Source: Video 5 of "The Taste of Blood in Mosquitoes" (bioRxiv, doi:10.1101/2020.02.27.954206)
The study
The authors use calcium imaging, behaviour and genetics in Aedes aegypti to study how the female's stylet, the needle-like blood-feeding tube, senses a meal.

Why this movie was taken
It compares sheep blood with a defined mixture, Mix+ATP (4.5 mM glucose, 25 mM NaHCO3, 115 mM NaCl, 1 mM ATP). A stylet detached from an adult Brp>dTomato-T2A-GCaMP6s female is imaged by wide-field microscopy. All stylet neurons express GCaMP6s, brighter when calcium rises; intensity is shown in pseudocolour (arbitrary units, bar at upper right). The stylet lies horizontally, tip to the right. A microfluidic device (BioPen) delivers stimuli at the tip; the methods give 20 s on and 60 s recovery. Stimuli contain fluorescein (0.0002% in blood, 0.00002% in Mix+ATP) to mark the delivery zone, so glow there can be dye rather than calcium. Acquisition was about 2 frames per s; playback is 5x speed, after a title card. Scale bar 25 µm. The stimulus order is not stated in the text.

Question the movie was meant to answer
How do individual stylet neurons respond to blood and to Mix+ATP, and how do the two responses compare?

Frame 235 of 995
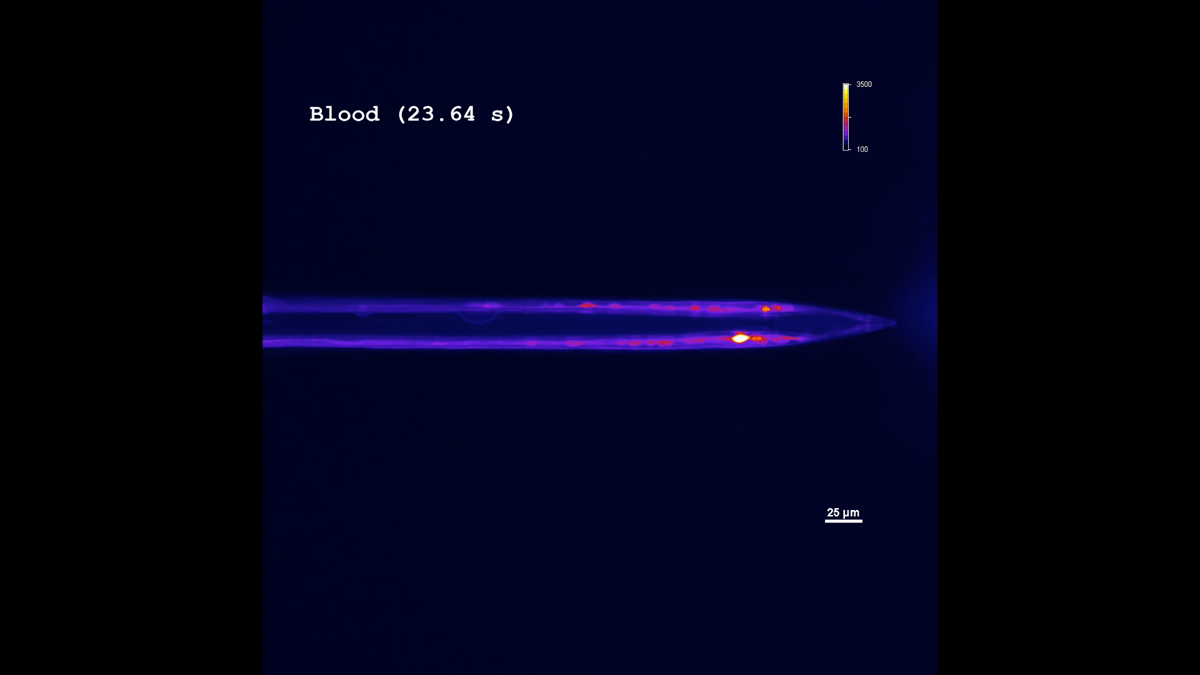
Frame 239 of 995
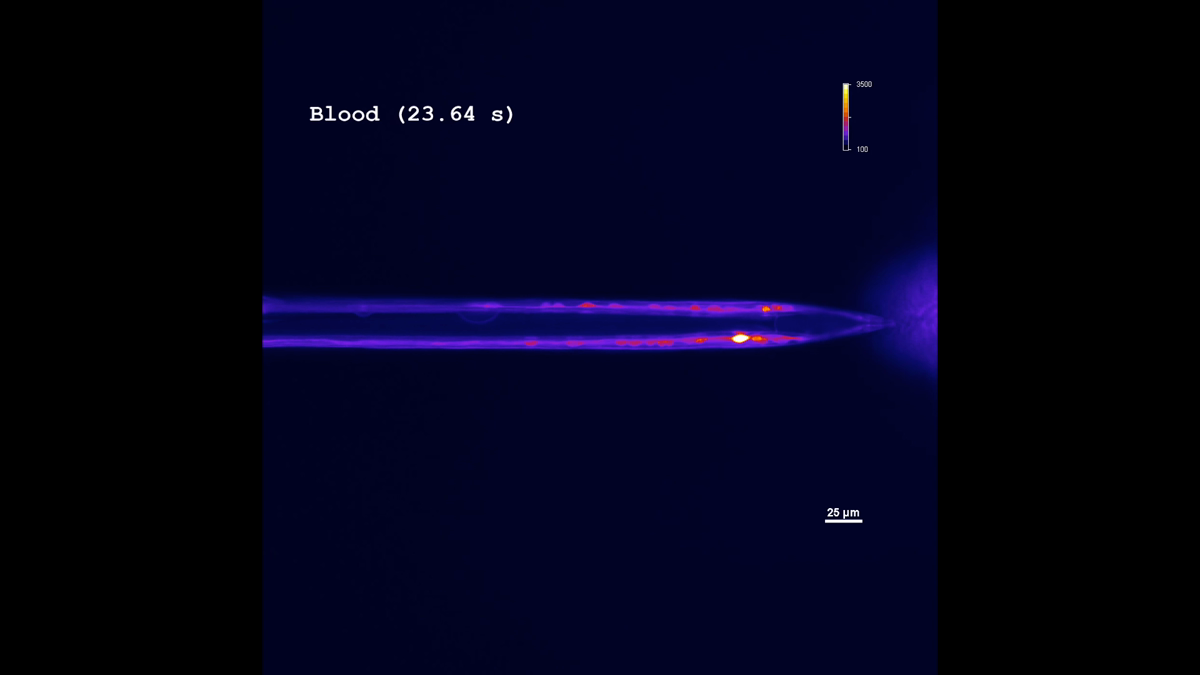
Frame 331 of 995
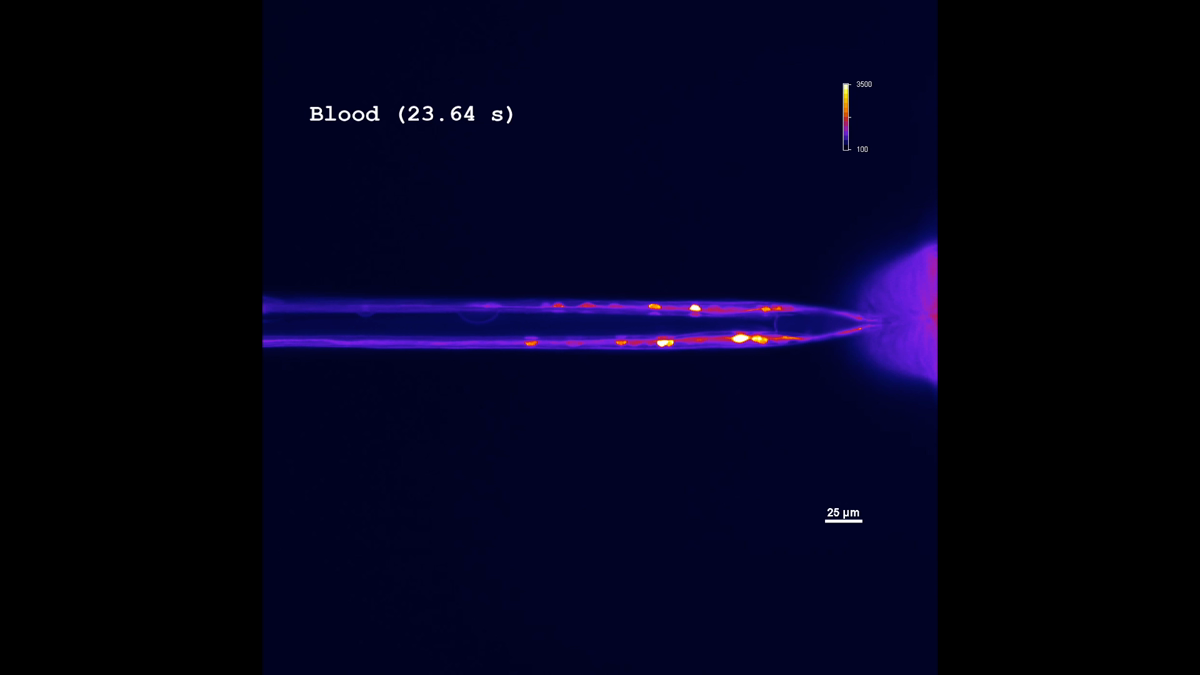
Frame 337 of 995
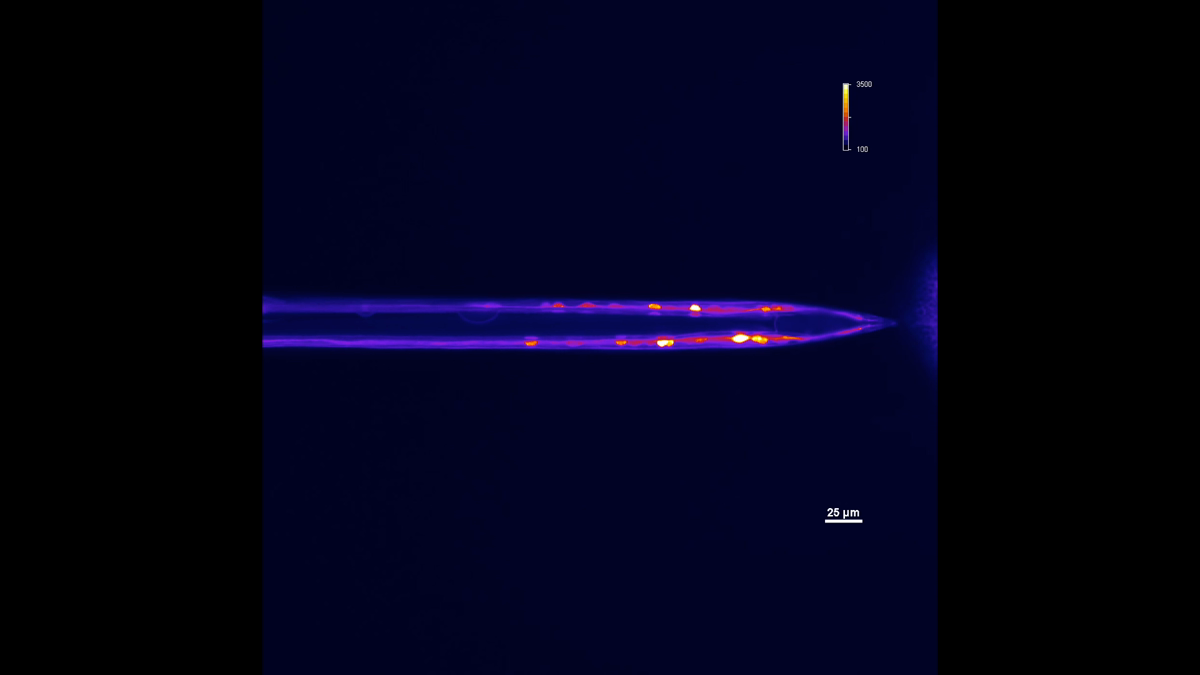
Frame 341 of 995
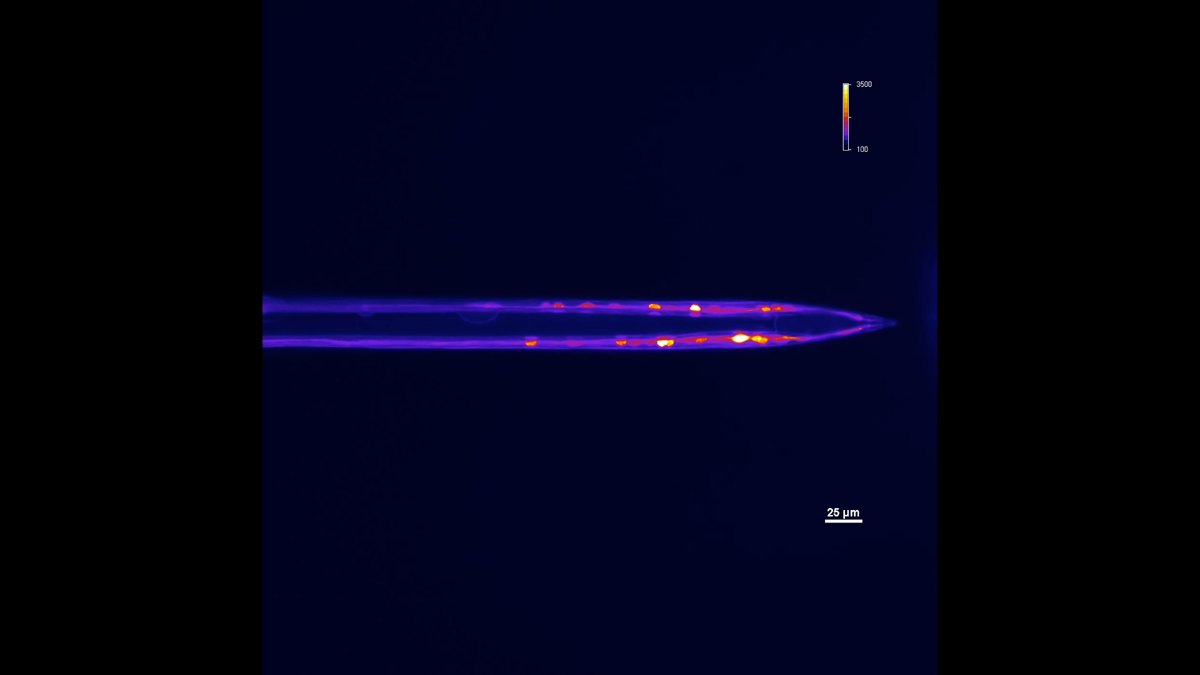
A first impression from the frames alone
A responder shows on, sag and off-rebound phases in blood, but not in Mix+ATP. Seen: this cell leads the blood response, is distinct by frame 258 and fades through frames 286-331 while the plume looks steady. It brightens again at frames 337-343 as the plume withdraws, then returns to rest by frame 371. In Mix+ATP (frames 649-749) the same soma becomes much brighter and holds, with no comparable sag or rebound. Inference: simple adaptation predicts the sag but not the rebound. Two explanations fit: something in blood restrains the cell and is released at washout, or the cell has a bell-shaped dose response and passes through its preferred concentration twice, at the leading and trailing edges of the blood pulse. A flow-off response is also possible, but Mix+ATP withdrawal gave no similar rebound. This is one cell and one trial.

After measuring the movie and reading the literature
Some blood-tasting neurons flare again as blood leaves
When blood reaches a mosquito's feeding needle, a few taste neurons light up, fade while the blood is still there, and flare again as it is withdrawn; the paper already plots such a trace without comment, and why it happens is untested.

The identity of these cells and the cause of the waveform cannot be tested in these movies: no single ligand, plasma, lysate or isotonic bath was shown to this stylet.

The pixels are sound. The named soma rises first when blood arrives, loses 58% of its response while the plume is still strengthening, and regains a quarter of its peak within about 1.2 s of plume withdrawal. In Mix+ATP it is twice as strong, nearly flat, with no rebound. Image shift is 0.03 pixel or less and neighbouring responders dim as this cell brightens, so motion, focus and dye are excluded.

It is not a single cell, but the group is small. Judged against each cell's own plateau, 2 of 11 responders rebound in Video 5: the target and U546 on the opposite nerve. Three weaker candidates fail. In Video 4, 3 of 13 rebound at the first blood pulse, 0 of 13 at the second, 3 of 13 at the third and 0 of 13 after water. No cell there does so at all three pulses. By contrast, Fig 4I draws one neuron with this double peak at 3 of 3 pulses. The authors call waveforms unique and stable, do not discuss this one, and analyse only peaks. The phenomenon is therefore already in print, unremarked.

What may be added is identity. The two cells have the lowest blood to Mix+ATP ratios of the 11 (0.46, 0.51), and the trend survives removal of the target or of clipped cells. That profile matches the ATP cluster in Fig 5G, while the five example blood traces of marked bicarbonate and Integrator-like cells show no rebound (Fig 6I,K). This is inference from one stylet.

For the cause, the bath is MilliQ water. Red cells stressed at the leading and trailing edges could release ATP, with ATP-poor blood between. This explains the silence after cell-free Mix+ATP and after water. Two things count against it: Video 3 shows discrete red cells without mass lysis, and Video 4's second pulse withdrew as fast as the others without a rebound. I rate it 0.4. Restraint by undiluted blood (0.22), an intrinsic OFF response (0.15) and shear release from red cells (0.1) remain open. A bell-shaped response to a Mix+ATP component is disfavoured, though near-saturation could hide a small rebound.

Decisive test: repeated blood pulses in isotonic saline, with plasma, washed cells, lysate and apyrase-treated blood. Loss of the rebound in saline or with apyrase supports edge release; persistence in saline supports restraint or an OFF response.

Verdict: real, seen in few cells, variable between pulses, already plotted by the source, cause unknown. Its main use is a caution about delivering blood into water.

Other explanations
(a) Something in undiluted blood (divalent cations binding ATP, plasma protein, breakdown products, ectonucleotidase) restrains the cell and is diluted at the edges: about 0.22. For: fits sag, rebound and their absence in Mix+ATP. Against: nothing tests it; also does not predict the missing pulse 2 rebound.
(b) Bell-shaped response to a Mix+ATP component: about 0.06. Against: Mix+ATP washout crosses lower doses with no rebound in either cell. A bell-shaped response to whole blood is not separable from (a) or from edge release.
(c) Flow or shear acting on the neuron: about 0.04; 0 of 13 after water, none after Mix+ATP. Shear-driven ATP release from red cells: about 0.1, not separable.
(d) Intrinsic OFF response or recovery from desensitisation: about 0.15. For: OFF responses exist in fly larval taste cells; u674 and w598 lose peak over pulses. Against: no OFF after stronger Mix+ATP responses, though near-saturation could mask it.
(e) Motion, focus, dye: under 0.02. Plain adaptation predicts the sag, not the rebound. Remainder about 0.01-0.03 other.

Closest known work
1) Source preprint 10.1101/2020.02.27.954206 (opened): nearest; same waveform plotted in Fig 4I for one neuron. Left as new: its absence in Mix+ATP in the same cells, its association with a low blood/Mix+ATP ratio (2 of 11 cells, one stylet), its pulse-to-pulse inconsistency in Video 4, and the water-bath caution.
2) PMC8709573 (opened): Drosophila larval taste neurons with ON, late and OFF calcium responses, water washed. Same: rise at tastant removal in primary taste cells. Differs: single tastants, no cells in the stimulus.
3) PMC8307140 (opened): hypotonic ATP release from red cells is lytic. Mechanism only, no taste cells.
4) PMC5744585 (not opened; abstract): hemolysis as ATP source.
5) From memory, untested: ON and OFF responses in fly bitter neurons; not returned by search.

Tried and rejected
Rejected: motion or focus (Video 5 shift 0.03 px or less; Video 4 up to 0.21 px slow drift, about 0.05-0.08 px at washout); axon spill-over; dye; noise; single-cell oddity.
Against my own reading: A531, B621 and U558 fail the strict test; Video 4 blood 2 gives 0 of 13; u628 never passes and u674 passes only at blood 3; two or three non-rebounders rise slightly after water (u764 +19, 708 +18, u708 +16), within about 2 SD of their noise; Video 3 shows no mass lysis; the target is not proximal; display clipping affects the ratio in some cells. Sag cells in Video 4 lose peak over pulses (w598 699, 454, 251), at odds with 'stable' in the paper; one recording, not pursued.

